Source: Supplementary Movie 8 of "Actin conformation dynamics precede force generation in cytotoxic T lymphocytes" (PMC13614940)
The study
The authors express two fluorescent F-actin probes together in primary mouse CTLs and film them during migration and contact with activating gels or target cells, combining this with traction force microscopy on the gels.

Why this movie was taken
It follows a CTL meeting a real target cell rather than a coated gel. The CTL, from an OTI mouse, expresses eGFP-utrnWT (yellow; wild-type utrophin actin-binding domain) and mApple-utrnLAM (magenta; a mutant version with altered F-actin binding), used to report different F-actin conformations. The target is an EL4 cell with membrane-targeted Electra2 (cyan), pulsed with the OVA257-264 peptide that OTI cells recognise. Targets were seeded on ICAM-1-coated dishes. Spinning-disc confocal, one merged panel; the supplement calls Movie 8 a maximum intensity projection and Movie 9 a single slice, but the frames here look like a thin section, so this is unsure. Printed clock 0 to 1760 s, 89 frames, about 20 s apart. Scale bar 5 µm.

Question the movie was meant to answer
How are the two F-actin probes distributed in the CTL, and does this change over time as it meets a target cell?

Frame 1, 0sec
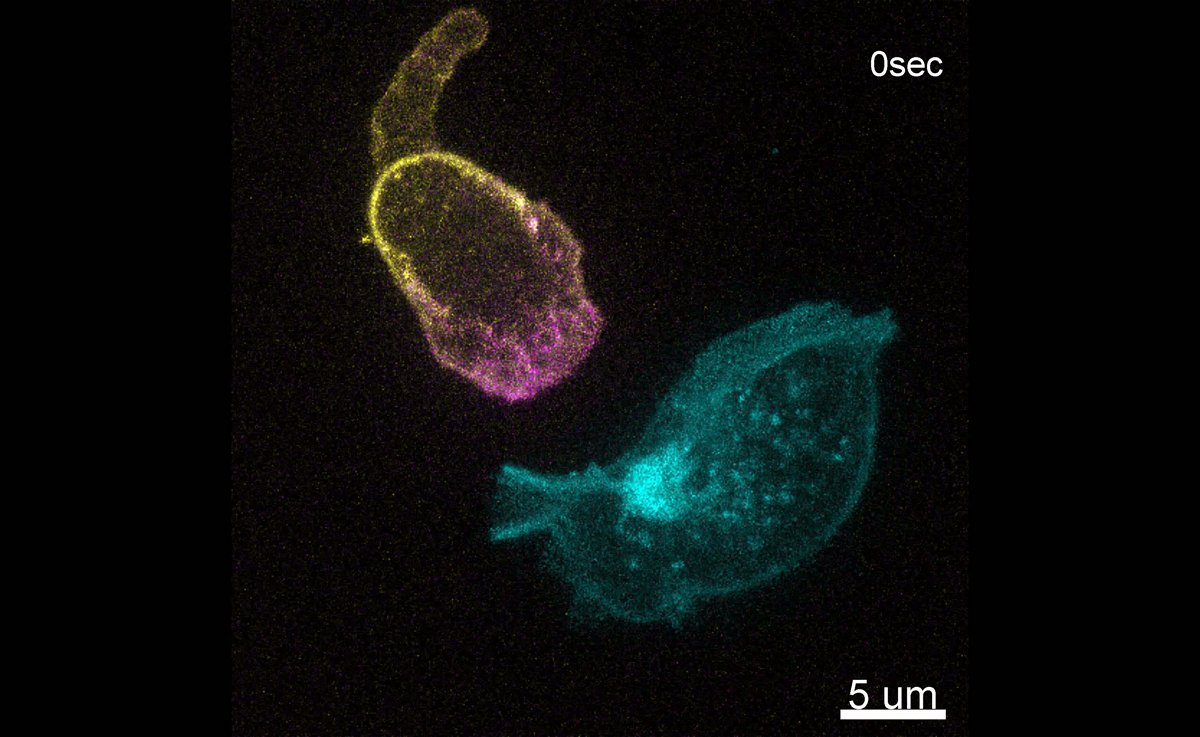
A cytotoxic T lymphocyte hunts by crawling: actin polymerises into branched networks at its leading edge, while myosin-bound cortical actin typically contracts the rear. When its T cell receptor recognises antigen, here OVA257-264 on MHC class I of the EL4 target, the cell normally remodels this actin into a synapse, through which it pushes, pulls and delivers perforin and granzymes. Both probes bind F-actin, so differences in where they settle may reveal filaments of different conformation, shaped by tension, bound proteins or network architecture. In other cells utrnLAM is already known to favour lamellipodia and the leading edge more than utrnWT does [PMC7688639]. The experiment asks whether contact rearranges that pattern.

For now the CTL is not visibly touching the target; about 3 µm separates them in this projection. It is already polarised: utrnLAM is enriched in the broad, ruffled end nearest the EL4 cell, whereas utrnWT marks a smooth cortex around the opposite end and a long tail, probably the uropod. The probes overlap along the flanks. This resembles a migrating cell with its front toward the target, although one frame cannot prove direction. The dark interior is probably mostly nucleus. The EL4 cell is spread and extends a protrusion, probably anchored through LFA-1 on ICAM-1. The bright cluster at the protrusion's base may be folded plasma membrane or Golgi, and the puncta are likely endosomes.

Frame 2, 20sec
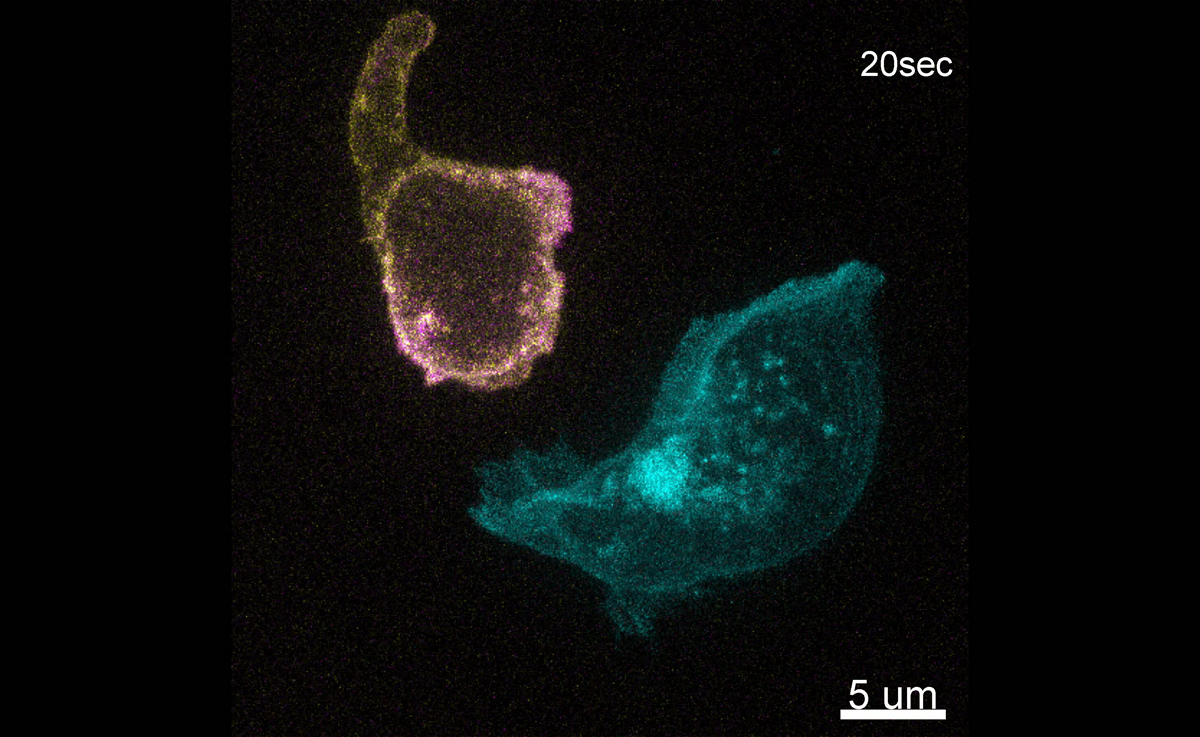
The CTL is partly dismantling its single front and testing another direction, a switch that happens before any visible contact with the EL4 cell. The broad utrnLAM-rich end facing the target has pulled back into a rounder, scalloped margin, while a new utrnLAM-rich lobe bulges from the flank, most likely a lamellipodium built by local Rac- and Arp2/3-driven branching. The strong utrnWT cap at the base of the tail has faded, and both probes now share most of the cortex; only the tail stays mainly utrnWT. Lymphocyte actin is known to turn over within seconds to tens of seconds, so 20 s is enough for the probes to follow newly built and dissolving networks. A relaxing contractile rear could explain the lost cap, although rolling of the cell could contribute.

The EL4 cell also fans out its protrusion, yet a gap of about 3 µm remains, so visible touch did not trigger the change.

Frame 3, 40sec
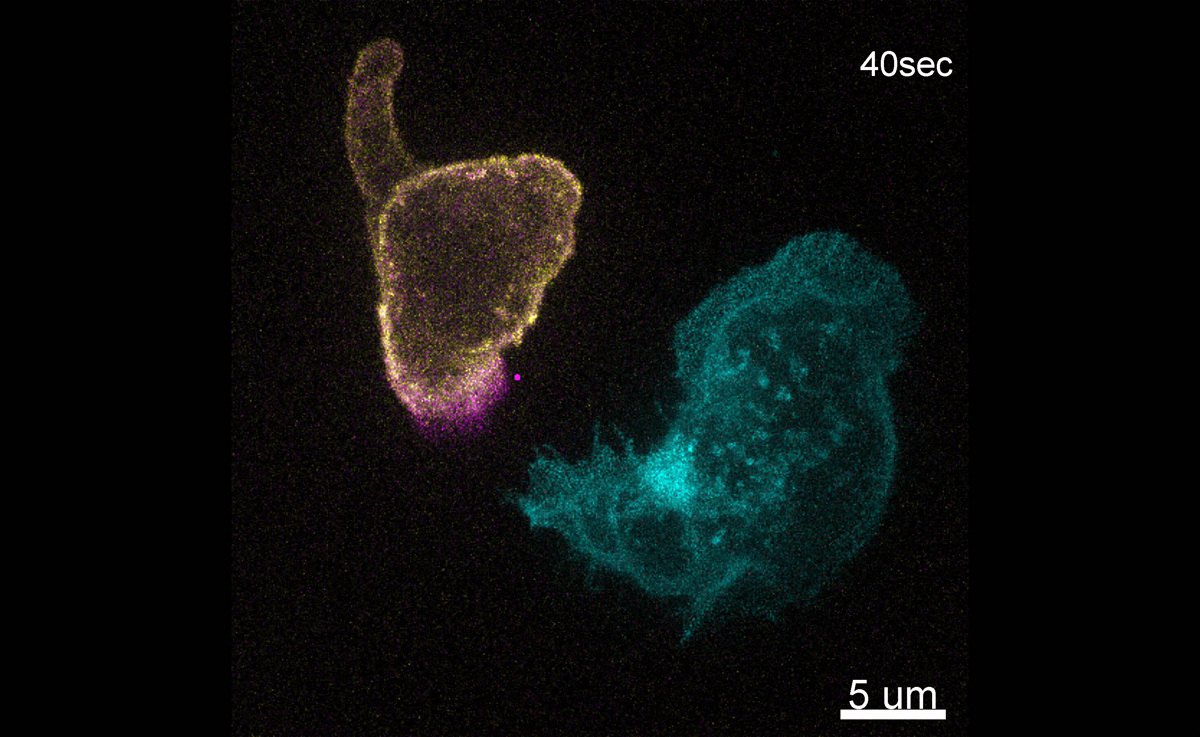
The CTL has abandoned its side lobe and rebuilt a single front at the end facing the EL4 cell, so the turn suggested at 20 s was only a brief trial. The flank lobe is now a smooth cortex without utrnLAM enrichment, while the new front has pushed out about 2 µm and the tail tip has followed by about 1 µm, supporting the tail's identity as the uropod.

The probes separate within this front: utrnLAM fills the outermost rim, and utrnWT joins it about 1 µm behind. This could mean that newly assembled, probably Arp2/3-branched filaments favour utrnLAM, and that filaments favour utrnWT as they age, come under load or bind other proteins. The rim is blurred, so a fast-moving or out-of-plane edge may exaggerate the offset.

The EL4 cell retracts its protrusion tip, leaving thin, filopodia-like spikes, and spreads a lamella elsewhere. A gap of about 2 µm remains, so this polarity does not yet require visible synaptic contact.

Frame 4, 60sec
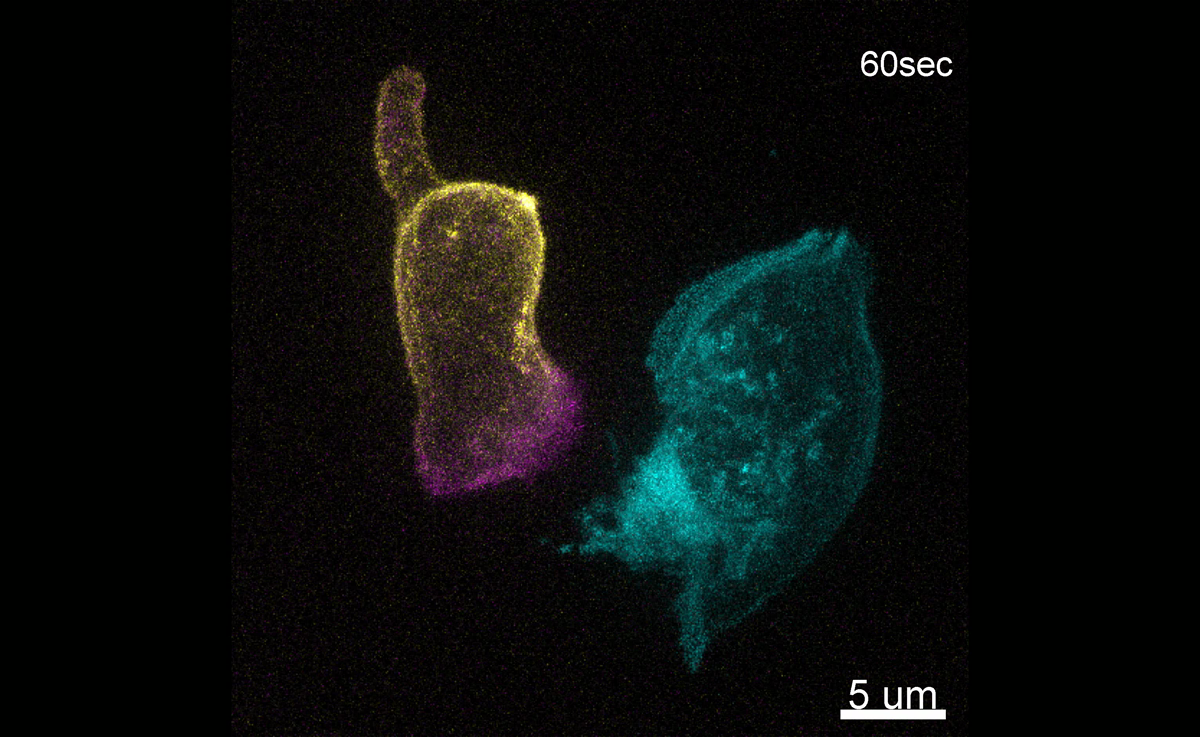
The CTL now commits to crawling: its front spreads from about 4 to 8 µm wide and advances nearly 3 µm, roughly 8 µm/min, while the rear of the body and the tail tip follow by just over 1 µm. The body narrows, with a waist behind the front, so the cell elongates. Rac/Arp2/3-driven protrusion probably leads, with myosin II squeezing the rear and flanks.

The probes now separate across the whole cell. utrnLAM dominates several micrometres of front, where utrnWT is weak; utrnWT has rebuilt its rear cap, with a bright spot at the retracting corner. This return with renewed movement fits a link to contractile cortex, though tension is not measured here. It also weakens my idea at 40 s that a moving edge or filament ageing over 1 µm explains the offset.

The EL4 cell pulls its protrusion back to ragged remnants. A gap remains, narrowest at faint target strands, so this polarity belongs to migration rather than a visible synapse.

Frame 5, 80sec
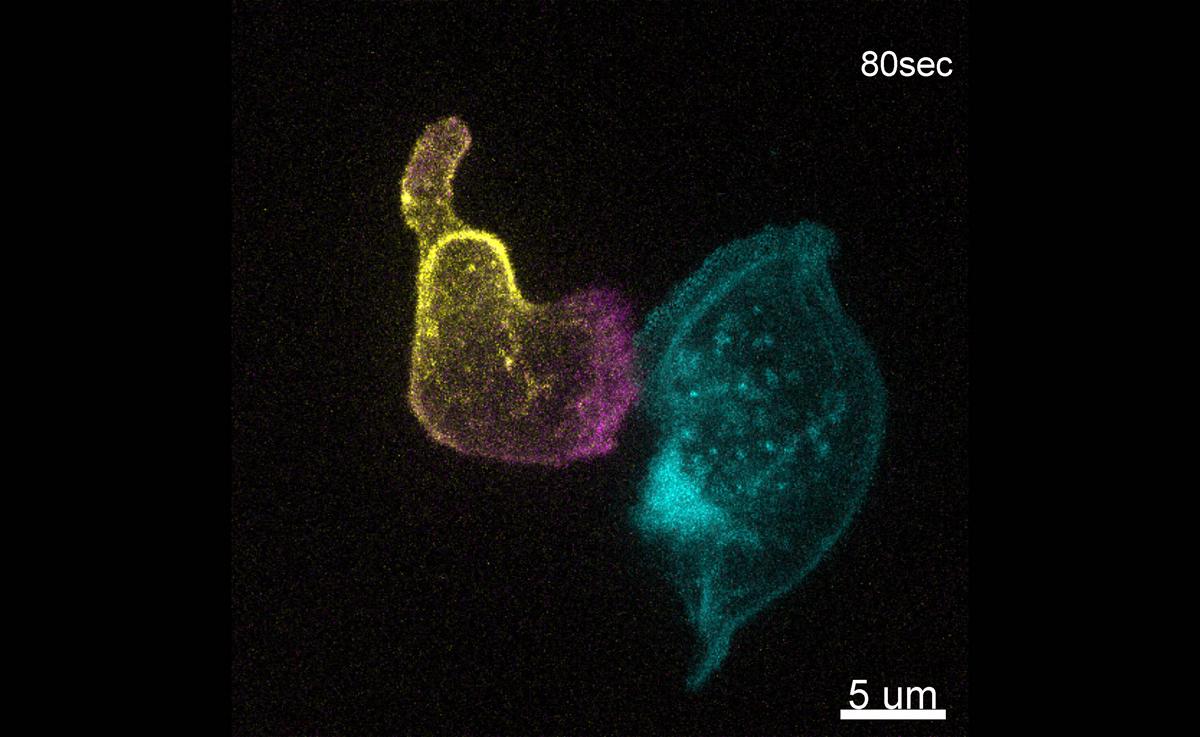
The CTL swings its front sideways toward the EL4 cell and reaches the edge of touching it. Its old leading end has pulled back about 1.5 µm into a smooth, mixed-probe flank, while a front nearly 8 µm wide meets or nearly meets the target's thin lamella in projection. A central slice of the same cell (Movie 9) still shows a gap of about 1 µm, so any contact is confined to another height, perhaps near the dish. The 60 s commitment was therefore to movement, not direction. What steered the turn is unclear: faint target strands may have touched the CTL, or it may simply have turned by chance.

The rear catches up, with the body and tail tip each moving over 2 µm, roughly double the previous step. The rear narrows and its utrnWT cap becomes brighter and continuous, strengthening the proposed link to contractile cortex, probably squeezing cytoplasm into the new lobe.

The approaching edge remains utrnLAM-rich, with no utrnWT build-up, so the CTL meets its target with its migratory front; T cell receptor signalling cannot be inferred yet. Internal utrnWT puncta near the former flank may be leftover cortex or folds.

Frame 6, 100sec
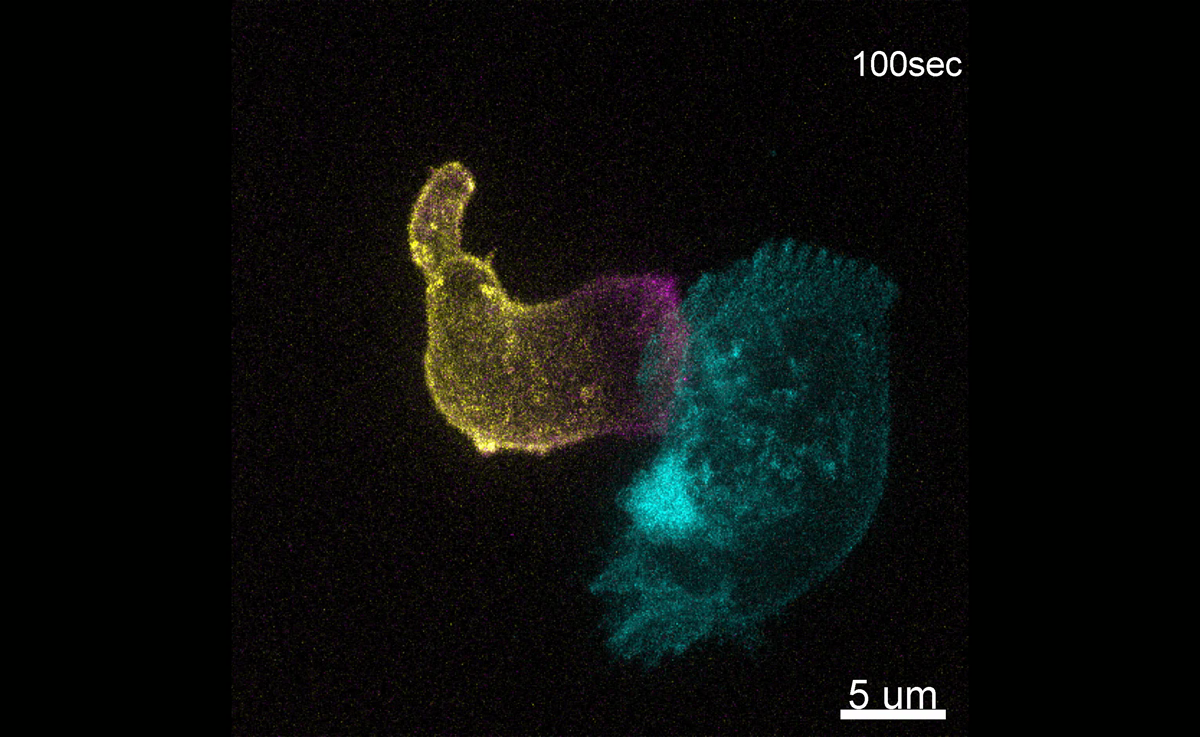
The CTL turns a tentative approach into close engagement, with its front advancing more than 2 µm and now overlapping the EL4 edge by about 2 µm. A central slice (Movie 9) shows the two cells meeting side by side, so the overlap lies at another height: the CTL probably slides under or over the target's thin lamella, perhaps with LFA-1 helping it grip. The tail tip follows by about 2 µm, so the cell is still crawling.

utrnLAM stays confined to this front and is brightest at the free corner beside the target. It forms only a thin, weaker rim within the overlap, where utrnWT remains scarce. Neither probe shows a synapse-like ring, so signalling still cannot be inferred.

The rest of the CTL becomes utrnWT-dominated, including the former front, which was mixed 20 s ago and now carries a bright spot. This suggests the rear is realigning opposite the new front. The smooth utrnWT cap thins as the cell turns, although the rear as a whole keeps its probe balance. The EL4 cell spreads a spiky, fanned lamella, probably by its own protrusion.

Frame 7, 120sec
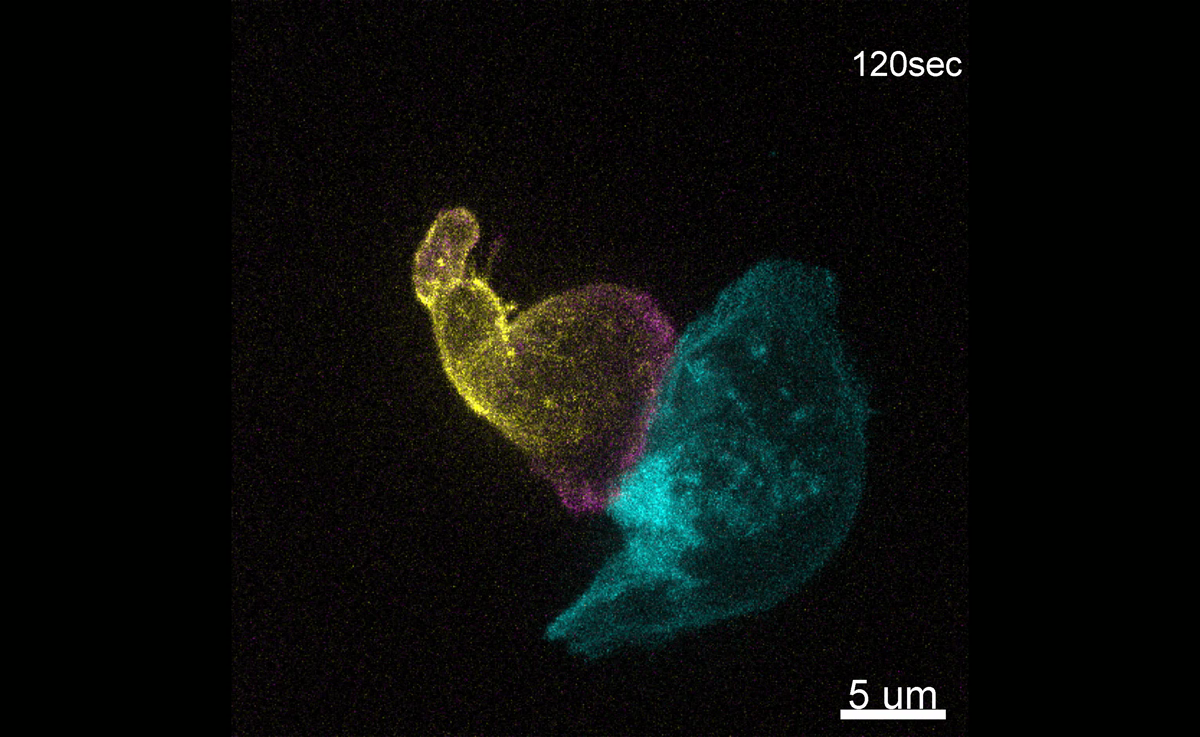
The CTL broadens its grip on the EL4 cell, turning the partial overlap into a tight interface that lengthens from about 6 to 8 µm. Most of this gain comes from a new utrnLAM-rich lobe spreading along the target toward its bright membrane cluster. utrnLAM now lines the contact as a thin rim, thickened at both free ends, and utrnWT reaches much closer behind its middle. Protrusion may be continuing at the contact margins while the centre settles, as in early synapse spreading, but crawling along the target would look similar and signalling remains unproven. F-actin still runs along most of the contact in a central slice (Movie 9), so the middle has not yet cleared. The overlap shrinks by about a third, so the front now abuts the target more than it slides across it.

The rear is still being pulled in: the tail tip follows by about 2 µm, the bright utrnWT spot disappears as its flank straightens, and utrnWT stays strong there and at a deepening notch, probably squeezed by myosin II. A thin strand beside the tail is probably a retraction fibre.

The EL4 cell loses its ribbed lamella and gathers its opposite protrusion into a point.

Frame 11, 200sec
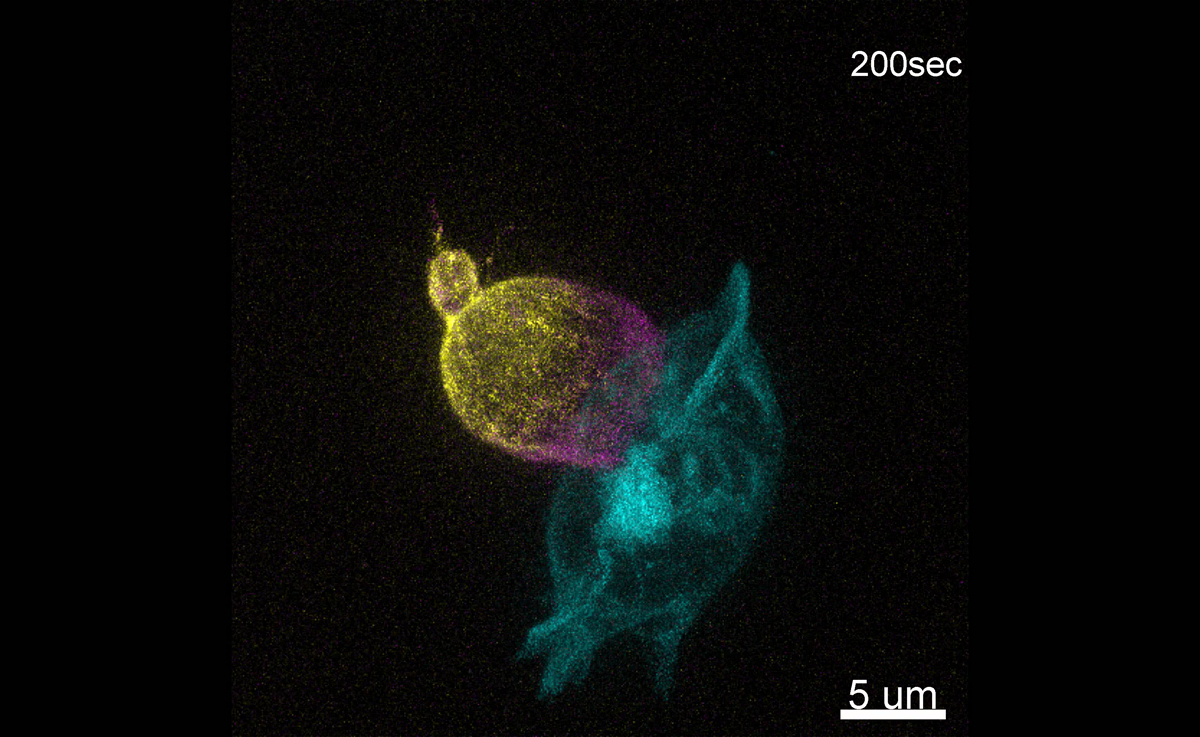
The CTL stops travelling and settles onto its target, which looks more like an arrest at contact than continued crawling along it. Its body barely advances, and the neck behind it is absorbed as the cell rounds up, leaving the uropod as a knob about 2 µm wide. The tail tip moves only about 2 µm in 80 s, trailing retraction fibres. T cell receptor signalling is known to give such a stop signal, but adhesion or a physical block could also halt the cell.

The overlap with the EL4 cell deepens to about 5 µm by 180 s, then eases to about 4 µm; a central slice (Movie 9) shows much less, so the interface is tilted. The EL4 cell folds into ridges and its far edge draws in by about 4 µm, so it supplies much of the closure, either pulled by the CTL or by its own contraction.

Despite the stall, utrnLAM still dominates the whole contact-facing end and utrnWT the rear cortex. The segregation therefore does not require forward travel. No closed ring shows in projection, but by 200 s the slice has utrnLAM-rich F-actin at both contact corners and little between. The synapse centre is therefore probably clearing. CTLs are known to reduce actin there within about a minute of contact [PMC4448150].

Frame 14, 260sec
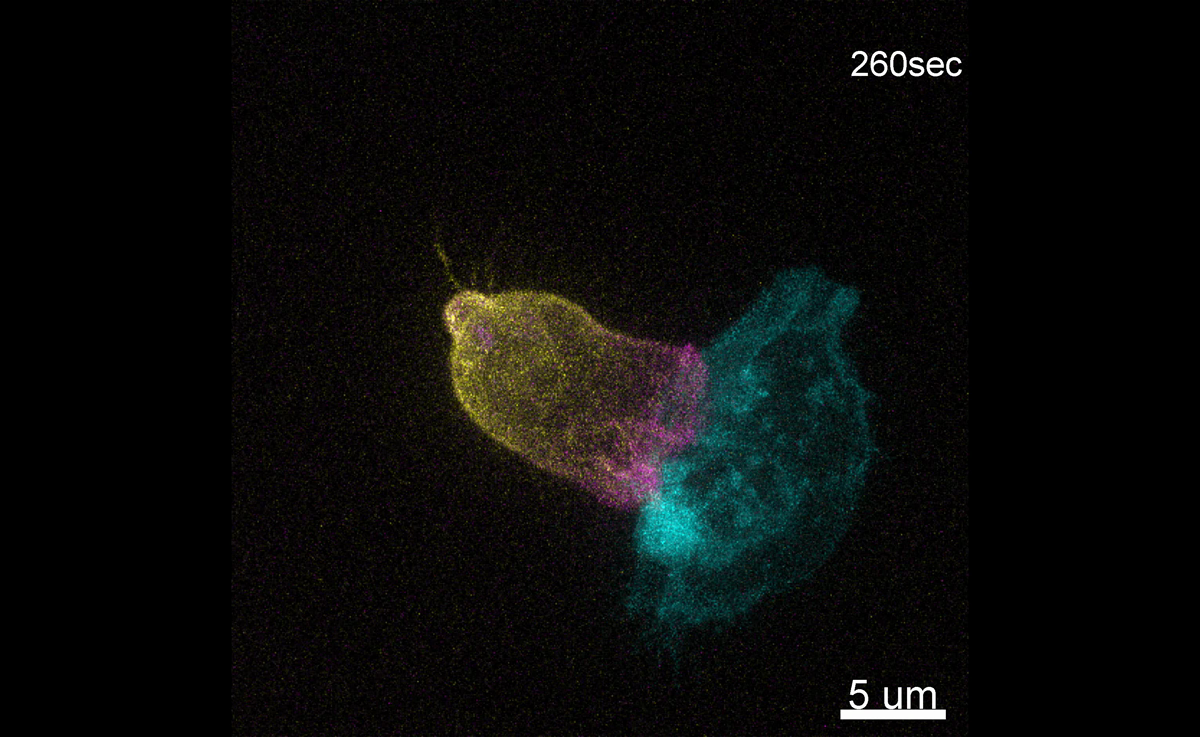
The CTL holds on as its target shifts away, stretching to keep the contact instead of sitting still. The EL4 cell moves first: its far edge shifts about 4 µm away, mostly between 220 and 240 s, as it withdraws its lower protrusions. The CTL's contact end then follows by about 2 µm while its rear moves only about 0.5 µm, leaving a waist behind the interface. The target may be pulling a firmly adherent CTL, or the CTL may be protruding after it or pushing it. The 200 s arrest therefore looks more like a pause.

utrnLAM gathers into a narrower band at the contact, thickest at both ends about 7 µm apart. In a central slice (Movie 9) these ends are two to three times brighter than the middle of a nearly flat contact, as expected when a plane cuts through an actin-rich ring with a thin centre. utrnWT still dominates the rear, though it dims as the uropod shrinks to a cap; cortical relaxation or bleaching could explain that. The stretched flanks gain no bright utrnWT, so stretching alone does not visibly recruit it.

